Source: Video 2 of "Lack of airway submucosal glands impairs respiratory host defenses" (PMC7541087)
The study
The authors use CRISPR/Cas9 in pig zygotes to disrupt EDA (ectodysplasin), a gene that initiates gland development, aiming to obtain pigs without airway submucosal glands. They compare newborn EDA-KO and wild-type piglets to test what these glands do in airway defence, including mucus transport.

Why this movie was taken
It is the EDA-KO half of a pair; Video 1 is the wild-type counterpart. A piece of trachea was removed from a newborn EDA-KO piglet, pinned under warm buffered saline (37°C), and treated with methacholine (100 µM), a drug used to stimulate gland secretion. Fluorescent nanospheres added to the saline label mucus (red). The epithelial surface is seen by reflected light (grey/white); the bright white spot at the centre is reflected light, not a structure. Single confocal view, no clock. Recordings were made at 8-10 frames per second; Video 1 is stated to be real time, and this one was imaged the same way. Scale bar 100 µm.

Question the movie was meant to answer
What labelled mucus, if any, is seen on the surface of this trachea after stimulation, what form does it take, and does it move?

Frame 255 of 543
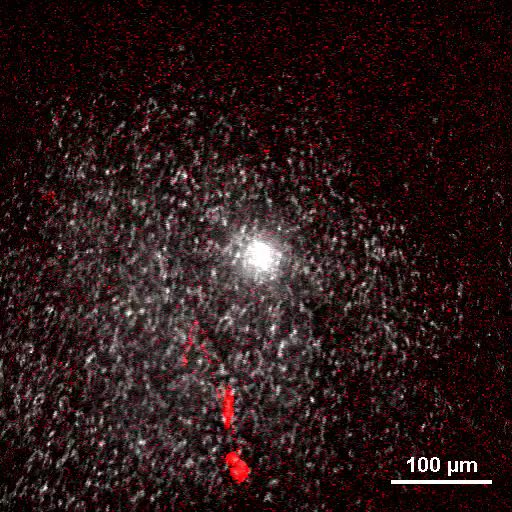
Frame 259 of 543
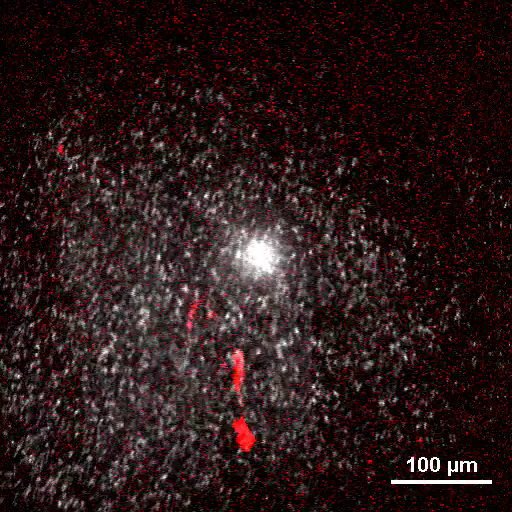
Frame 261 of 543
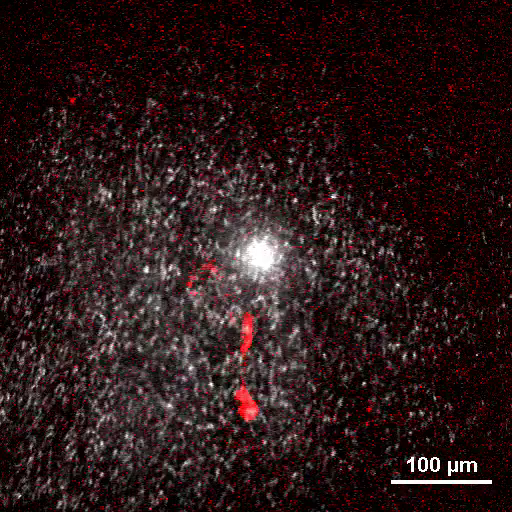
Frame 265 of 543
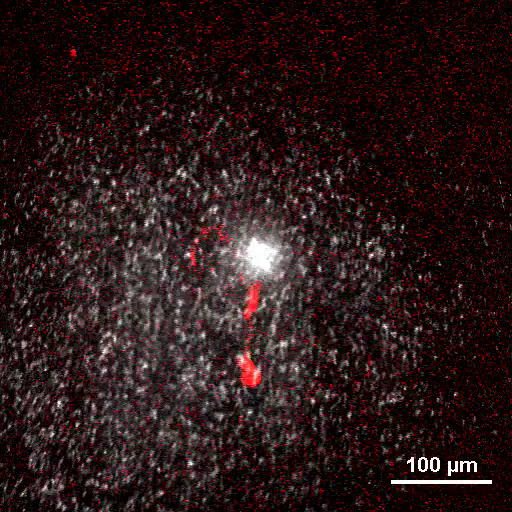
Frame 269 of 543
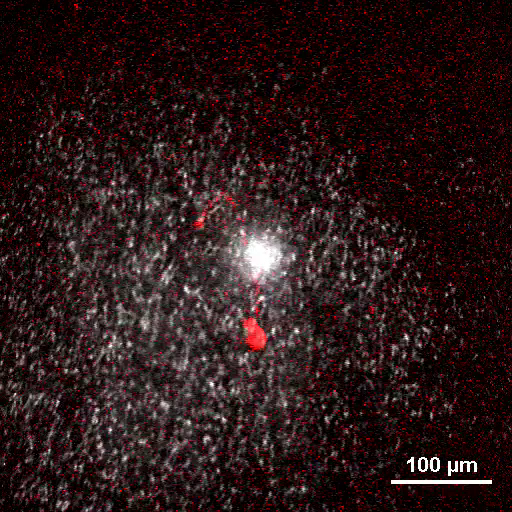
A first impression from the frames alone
Linked, strand-like mucus composite on a trachea meant to lack submucosal glands. Seen: thin threads, a rod about 40 µm long and a clump about 33 µm long cross together. A labelled thread bridges rod and clump most clearly at frames 261, 265 and 279, and their centres stay about 65-73 µm apart over about 340 µm of travel. Known: gland ducts are the usual source of strands in wild-type pig airways, but goblet-cell threads can also gather into larger assemblies. Inference: surface goblet mucus may have assembled upstream without glands. Residual glands, mucus from the cut tissue edge or stuck-together debris are alternatives. It is the one event here that does not fit a simple 'no glands, no strands' picture.

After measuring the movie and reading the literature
A small linked mucus-like chain without airway glands
On a piglet windpipe engineered to have no mucus glands, one small chain of thin threads, a rod and a clump drifted past as one piece; it may be mucus from surface cells gathered together, but nobody tested what it is made of, and the authors already report a few strands without glands.

What the object is made of was not tested and cannot be tested from this movie: there is no mucin or nuclear stain, no view of its origin, and no sections of this trachea. What follows is one event in one knockout explant.

The object itself is real. A labelled chain enters upstream at frame 243 and leaves by about 300-303. It has arched thin threads in front, a rod 40-46 µm long, a thin connecting thread and a clump 32-37 µm long. Rod and clump stay 58-70 µm apart, and the gap between them carries more label than any line beside it in 8 of 8 images tested. All 5 tracked pieces move at 260-328 µm/s, while 6 isolated dots move at 378-443 µm/s; the clump itself speeds up from 275 to about 330 µm/s. A physical link is the natural reading. The movie repeats each image about 3.6 times, so the evidence is some 16 images.

It is not a wild-type-like strand. It is at most 84 µm wide across the flow, and 0 of 152 images hold a continuous object 140 µm wide, against 85 of 194 in wild-type Video 1. The authors count only strands that touch two points 140 µm apart, so this one would not be counted. They also do not claim none: they write 'no or trivial numbers', and by eye 3 of 5 knockout pigs are above zero in Fig 6B. The first reader's claim that the event breaks the paper's picture is too strong.

Goblet mucus is the best guess. Knockout tracheas had no glands in 5 of 5 animals plotted, and their surface cells still contain both mucins. In gland-bearing piglets, small beads mark goblet threads that gather into assemblies and mark gland bundles poorly. Against this, published assemblies moved about 50 times slower and were mostly thinner, though not in submerged tissue. The clump is slightly brighter than its surround in reflected light in 4 late frames, which would suit shed cells, but comparable wild-type objects do this 13% of the time. Debris wrapped in mucus therefore remains a serious rival, and a missed gland a lesser one.

The other knockout explant movie has no moving composite, only a stationary line that builds up. It does not repeat the finding.

Nearest known work is PMC8620232; what is left as new is the gland-less setting, seen once. Staining collected pieces for MUC5AC, MUC5B and nuclei, with serial sections of the same trachea, would decide it.

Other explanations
1. Shed cells or debris from the cut or pinned edge, held by mucus: about 27%. For: single, compact event; explants are pinned. The clump's green (reflected) signal exceeds its surround by 6-14 grey levels in 4 of 4 late frames (283, 286, 290, 293), but by 0 at 279; the rod by about -1 to 2.5 in 283-293 and -6 at 279. The control weakens this: 13% of 216 wild-type objects of like size and 27% of 83 KO dots also exceed by 6 or more. So it is a weak hint. Against: flexible bead-covered threads look like mucus. Can coexist with goblet mucus.
2. Strand from a few missed glands: about 10%. For: some strands cross in 3 of 5 KO pigs by eye. Against: no glands in sections of 5 of 5 KO tracheas, which cannot exclude rare ones; the filmed trachea is not identified as sectioned.
3. Bead aggregate or fibre contamination: about 8%. For: saturated compact rod. Against: thin continuous threads.
4. Image artefact: under 1%. Repeats are playback duplicates; the pieces persist across distinct images.

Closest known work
Nearest: PMC8620232 (opened). Newborn piglet trachea: goblet threads under 2 µm collect fluorescent beads and join into thicker assemblies. Same: species, age, tissue, bead principle, threads plus thicker pieces. Differs: glands present, air-liquid interface on a tilt, about 6 µm/s. Left as new: only that a linked thread-rod-clump piece is seen on a trachea of a gland-less animal, 1 event.
PMC5596833 (opened): 40 nm beads and Alcian-blue gland bundles mark different mucus in wild-type piglets; no KO.
PMC10661087 (opened): model of gland strands sticking to tethered goblet threads; needs gland strands.
PMC9060506 (not opened, abstract): elastic strands in CF pigs, glands present.
PMC7541087 (opened): source paper; trivial strand numbers in KO, composite not described.

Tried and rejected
Treating 48 frames as independent: rejected, most are playback repeats. One-dot-per-frame speed estimate: only 1 usable pair; replaced by predicted-position tracking. 'The composite is reflective, so cellular': weakened by a wild-type and dot control. 'It contradicts Fig 6B': rejected, it fails the 140 µm rule and KO counts are not all zero. Video 4's line as a repeat: rejected, it does not move. 'It always moves slower than dots': weakened, the clump sped up to about 330 µm/s. Searches for follow-up in gland-less pigs found none describing this.

